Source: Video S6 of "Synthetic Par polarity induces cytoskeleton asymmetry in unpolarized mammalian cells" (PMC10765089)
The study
The authors use designed two-component protein arrays, added from outside, to cluster a transmembrane construct and any GFP-tagged protein bound to it. In rounded cells the arrays gather into a cortical cap. They use this in normally unpolarized mouse NIH/3T3 fibroblasts to ask what cortical polarity proteins do during division.

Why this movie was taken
It is the control in which GFP alone, not a GFP-tagged polarity protein, is targeted to the cap. Arrays were assembled on the cells, which were then held in mitosis with nocodazole and imaged live by spinning disk confocal after release. Single panel, probably a maximum intensity projection. The red-to-white signal is most likely GFP/array fluorescence in a false-colour table; bright spots are array clusters. The thin white line appears to be a drawn cell outline; an arrow in the first frame marks the 'Synthetic GFP cap'. The clock runs from 00:00 to 26:04, probably min:s. Scale bar length is not stated for the movie.

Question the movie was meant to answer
How does a cell carrying a GFP-only cap divide relative to the cap, and where do the clusters go?

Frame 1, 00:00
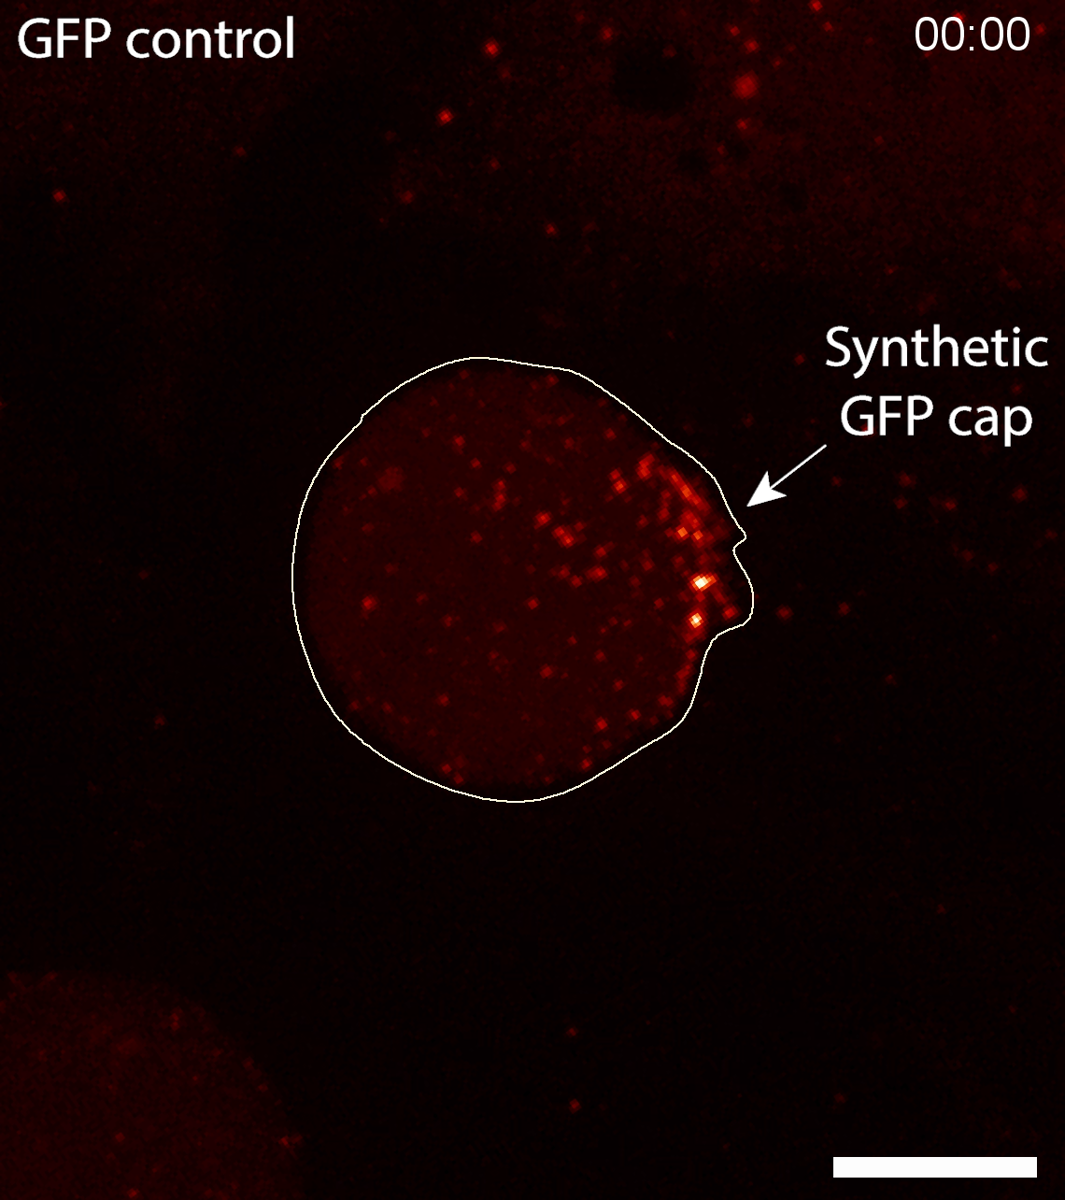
The NIH/3T3 fibroblast here is an unpolarized cell carrying an imposed polarity: protein arrays added from outside cross-link a transmembrane construct, and GFP bound to that construct is clustered with it. Normally a fibroblast rounds up for mitosis, its spindle lines up the chromosomes, and at anaphase spindle signals activate RhoA at the equator, so an actomyosin ring cleaves it into two daughters of similar size. Polarized cells such as neuroblasts add cortical Par proteins that can orient the spindle, sort fate determinants and bias daughter size. GFP should do none of this, so the control asks whether a clustered patch of membrane by itself affects division, and which daughter inherits it.

The cell is rounded and has no furrow, consistent with mitosis after nocodazole release, although without a spindle or DNA marker its exact stage is unknown. Its clusters are already polarized: the densest and brightest form a crescent along one side, while sparser ones dot the rest of the surface, so the cap is a strong bias rather than complete segregation. Weak, even signal inside is probably unclustered GFP. The outline bulges slightly beside the cap, perhaps a small bleb or retraction remnant.

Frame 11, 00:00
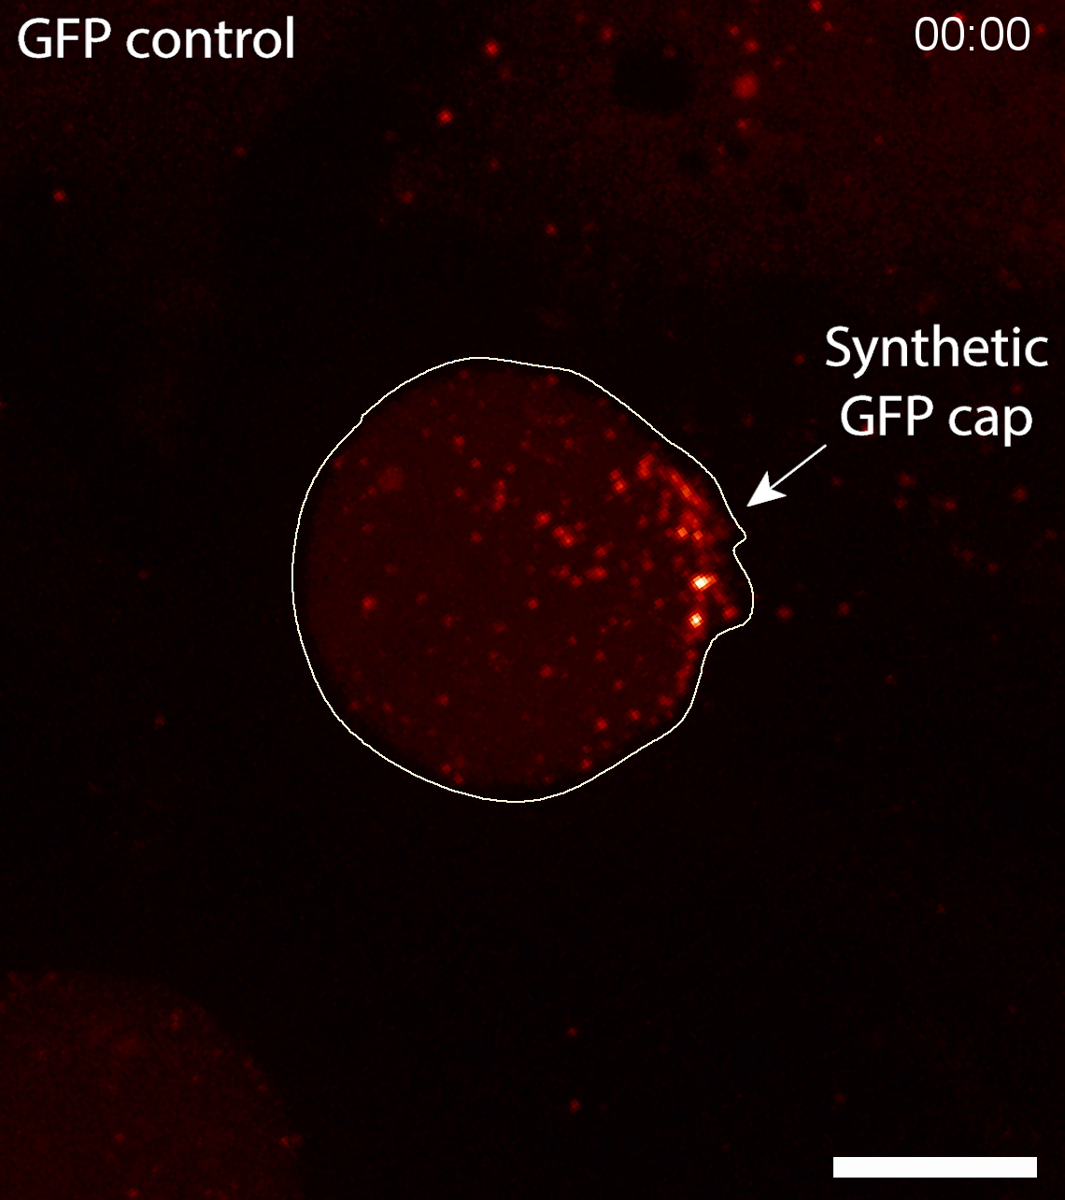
The fibroblast has not moved on in biological time: the clock still reads 00:00 and every cluster sits exactly where it was, so this is the opening time point held on screen. The stillness therefore says nothing about whether the arrays are anchored in the cortex or drifting within the membrane, nor about how long the cell waits before anaphase. It remains the starting state, a rounded, unfurrowed cell with its GFP clusters biased to one side, against which the position of any later furrow and the sharing of clusters between daughters can be judged.

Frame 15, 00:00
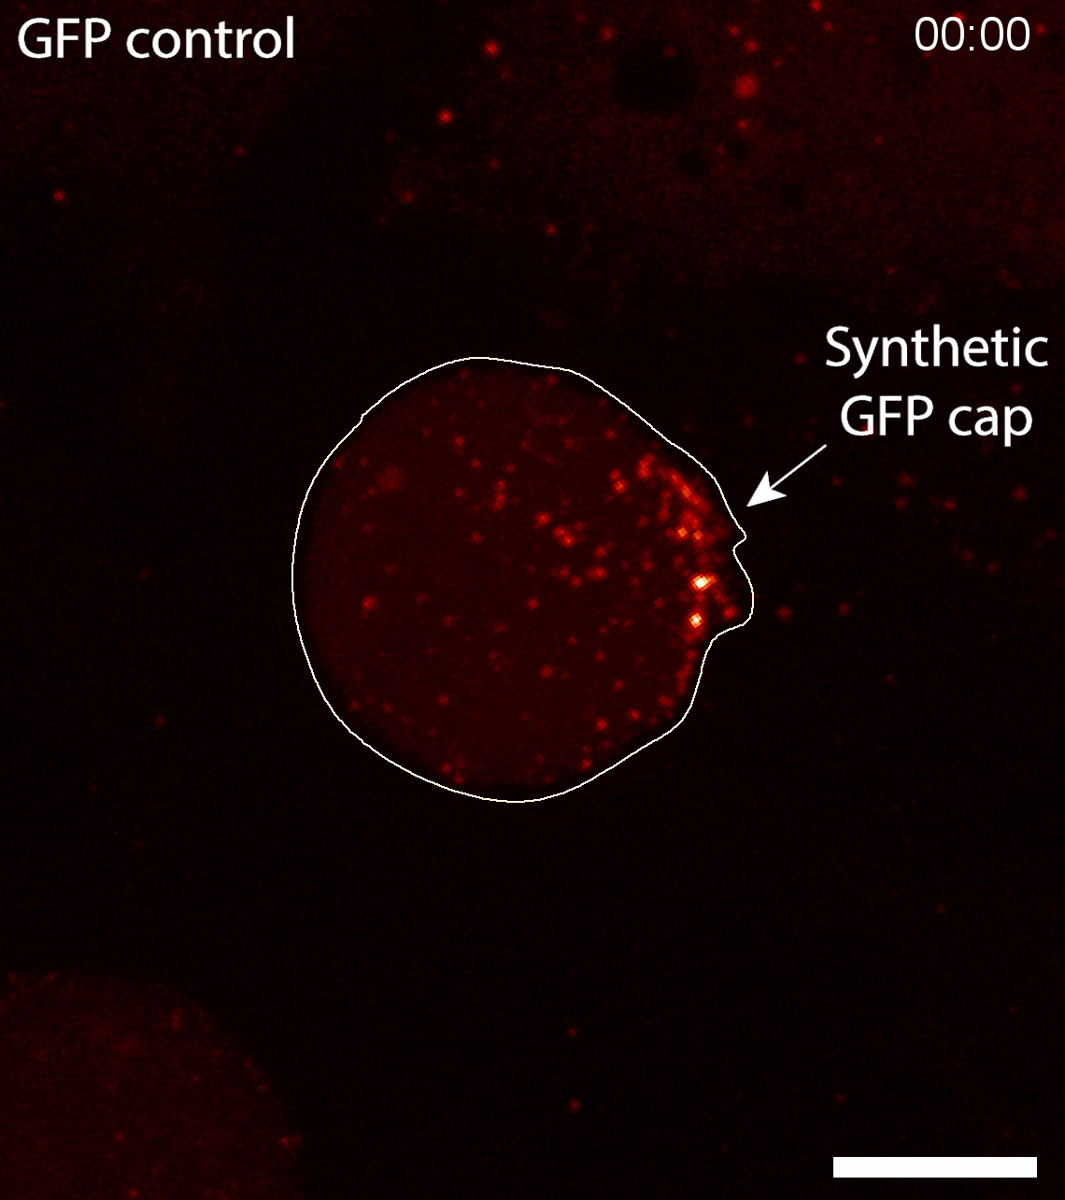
The fibroblast is still at its opening time point: the clock reads 00:00 and the cap, the scattered clusters and the cell outline are all unchanged, so no biological time has passed and nothing can be inferred about cap stability or mitotic progress.

One refinement to the first note: clusters that appear over the middle of the cell need not lie in the plane of its edge. If this is a projection through depth, most of them probably sit on the cortex above or below. Some could be internalized, but the arrays are designed to make clusters that resist endocytosis (PMC7617542), so that pool should be small. Clusters held at the surface would be expected to reach the daughters with the membrane and cortex rather than with the cytoplasm, and the crescent at the cell edge is the safest marker of the cap to follow into division.

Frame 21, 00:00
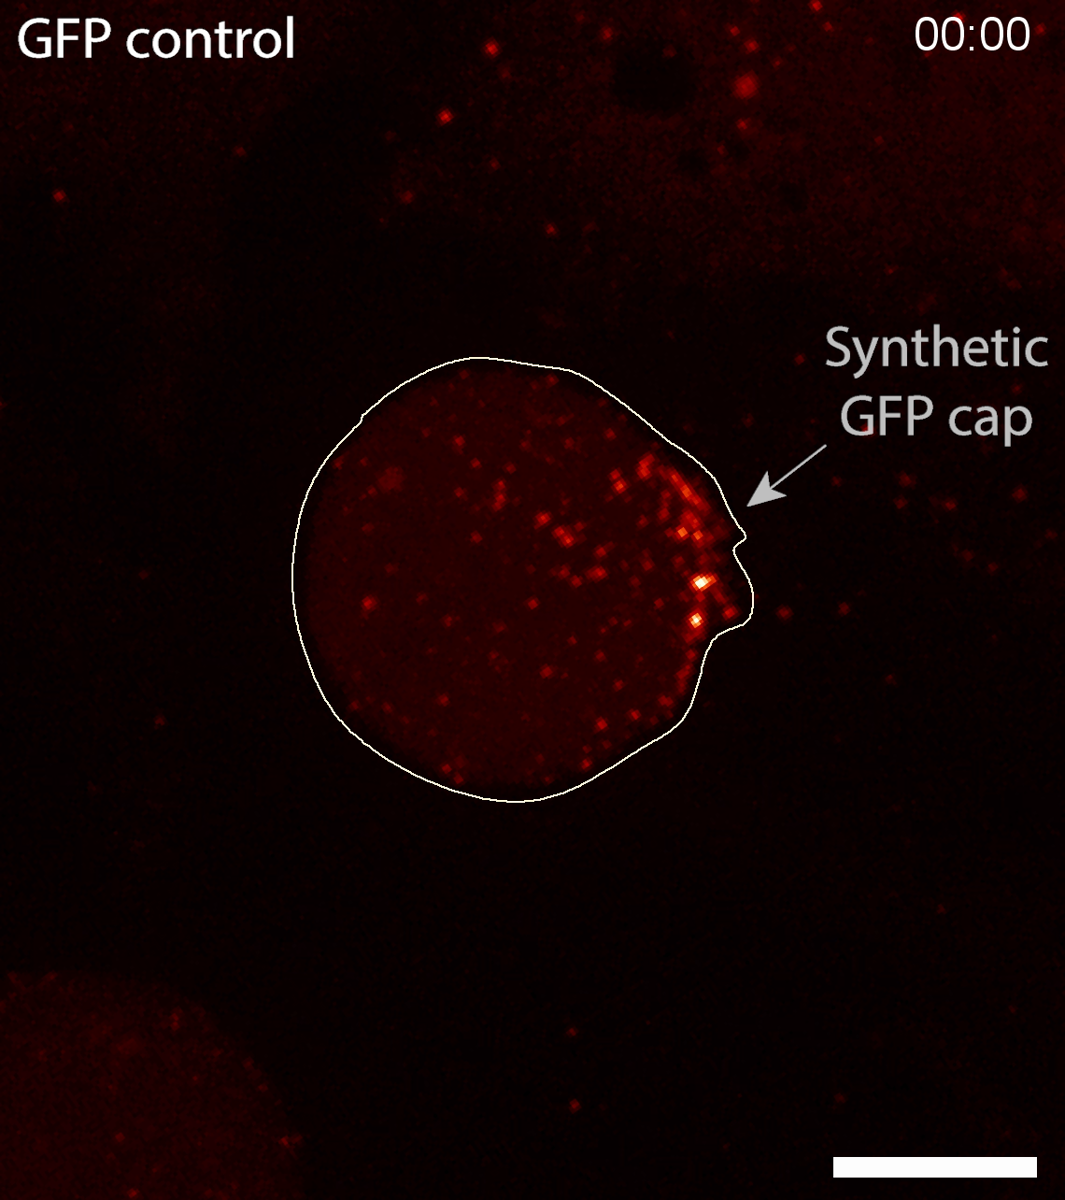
The fibroblast is still at its opening time point: the clock reads 00:00 and every cluster and the outline are unchanged, with only the label fading, so the cell has shown no progress through mitosis and no cap movement.

One detail bears on the bulge noted earlier. A cluster sits inside it, and two fainter ones lie just beyond the cell edge, roughly in line with it. Rounding fibroblasts commonly stay tethered to the substrate by thin retraction fibres made of plasma membrane, so these outer clusters may be arrays still bound to construct on such a fibre, which would favour a retraction remnant over a bleb. The evidence is weak, because similar faint spots are scattered elsewhere outside the cell and could simply be arrays stuck to the substrate or carried by neighbouring cells.

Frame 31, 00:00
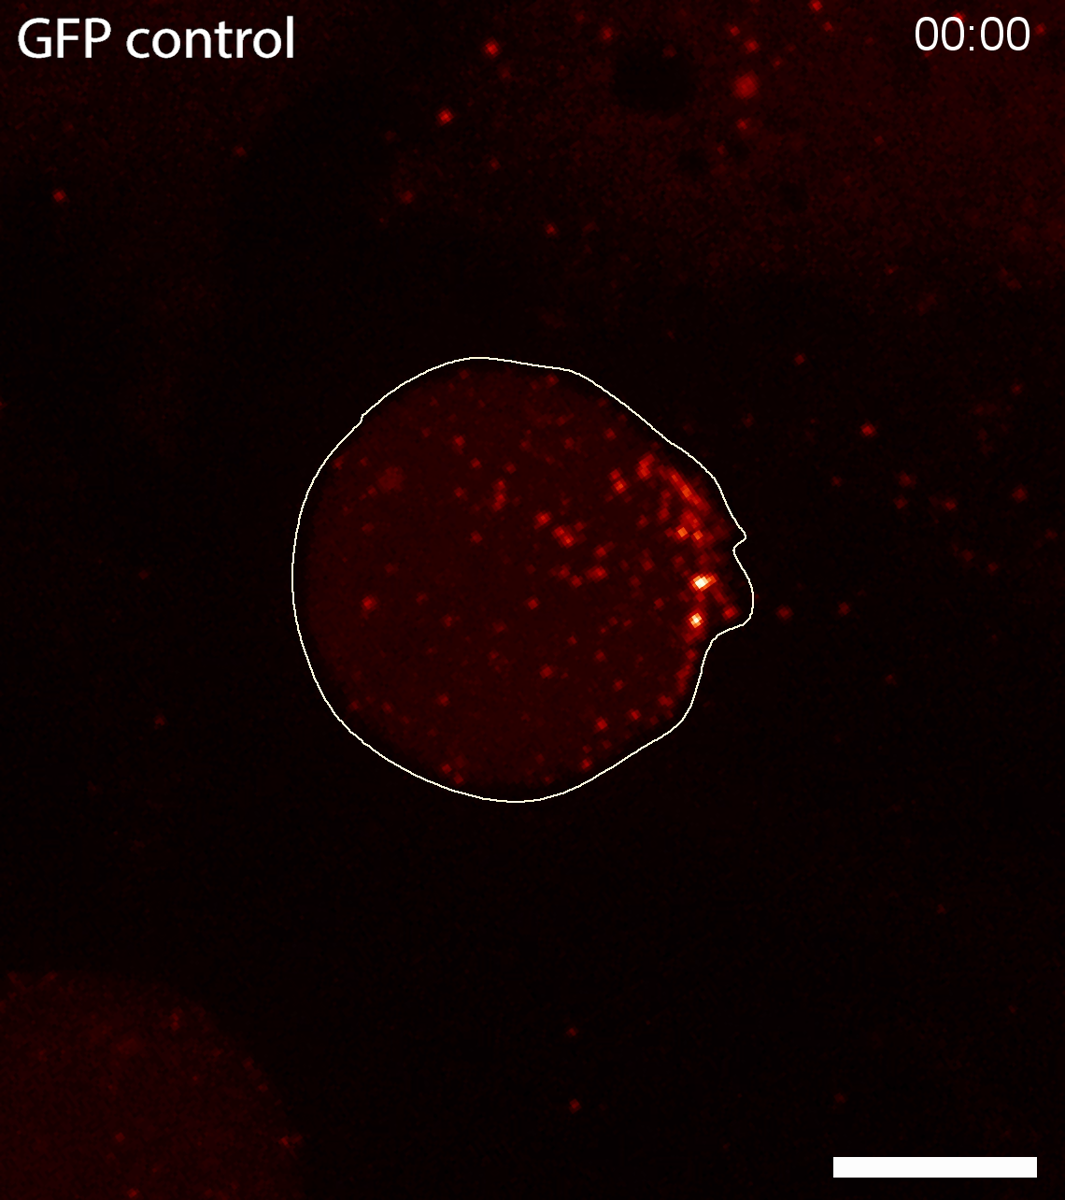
The fibroblast is still at its opening time point: the clock reads 00:00, and the cap, scattered clusters and outline are all unchanged. It has therefore shown no progress through mitosis, and cap stability remains untested.

With the label gone, the region beyond the cap is fully visible, and its clusters were there all along rather than newly shed or recruited. Several are about as bright as the two in line with the bulge, and they are scattered rather than arranged along that line. This weakens the retraction-fibre reading: the two aligned clusters could easily belong to a general background of arrays stuck to the substrate or held on thin, spread neighbouring cells. Whether the bulge is a bleb or a retraction remnant stays open; a bleb would be expected to retract within a minute or so, whereas a tethered remnant should last longer.

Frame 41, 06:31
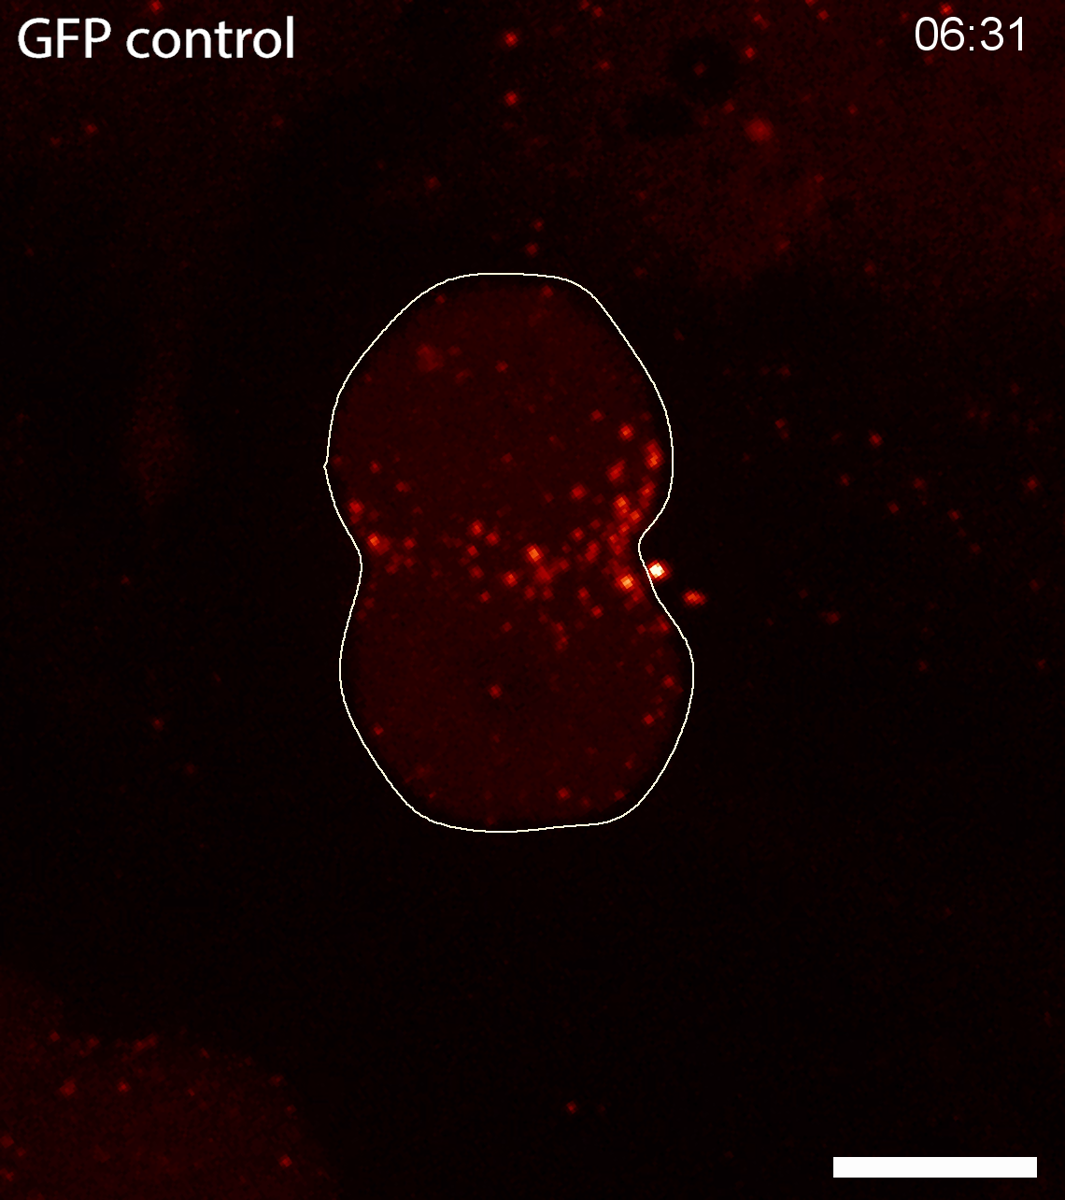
The fibroblast has entered anaphase and begun cytokinesis: within six and a half minutes it elongated by about a quarter and a shallow furrow formed on both sides, midway along its length, leaving two halves whose areas differ by only about 6%. The furrow cuts through the cap, so the presumed spindle axis runs alongside the cap instead of pointing at it, and neither daughter is set to inherit it whole; cluster fluorescence is split about 3:2 across it.

The clusters now form a band across the equator, with a few at the furrow opposite the cap, while both poles are sparse. The cap's position accounts for part of this, because the ends of the cell that became the poles already held few clusters. Even so, the middle fifth of the division axis rose from nearly half of the cluster signal to about two thirds, so clusters also became more concentrated there. The contracting equator may have gathered cross-linked surface proteins, while expanding polar membrane thinned them out. Long-range cortical flow is only one candidate: in human epithelial cells, cortical actin moves little toward the equator as it accumulates there (PMC5673306). The clusters' paths were not captured.

The bulge is gone. Two bright clusters lie just outside the drawn outline beside the furrow, perhaps left on a membrane remnant as the surface drew inward; shedding or an inexact outline are also possible.

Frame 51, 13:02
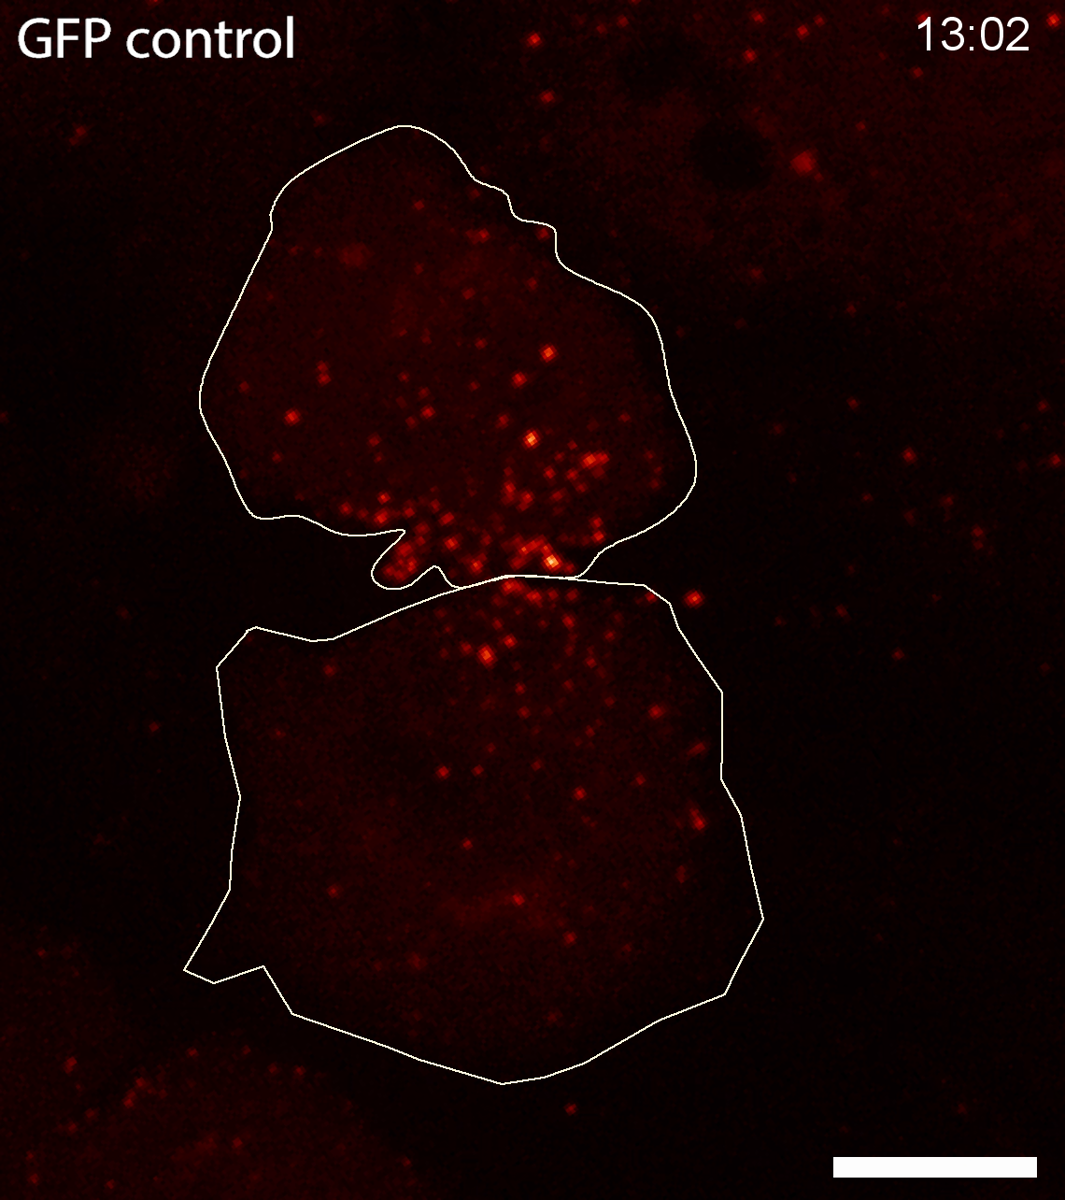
The fibroblast has nearly finished cytokinesis: the furrow has closed in from both sides, leaving two daughters that meet only along a short contact. A thin intercellular bridge probably still joins them, since abscission in mammalian cells usually takes much longer, but no midbody marker shows it. Both daughters have flattened into broad, angular shapes, as expected when falling Cdk1 activity lets adhesions re-form: together they cover more than twice the area of the furrowing cell. The daughter with fewer clusters already has a footprint about 1.4 times its sister's. Its diffuse GFP is also dimmer, as expected of a thinner cell, and the two halves were nearly equal at furrowing, so faster spreading is likelier than unequal division.

Clusters crowd beside the division site in both daughters, as expected if the ring drew the equatorial cortex inward. One daughter's outline holds clearly more, about three quarters of the cluster fluorescence, including a cluster-filled lobe beside the contact. GFP was therefore shared, but unequally, although clusters packed against the contact are hard to assign to one side. Other clusters lie farther from the contact, perhaps redispersing with the spreading membrane.

The outermost cluster by the old furrow stayed put while the cell reshaped, so it has come free of the moving cortex; it may be stuck to the substrate or held on a static membrane remnant.

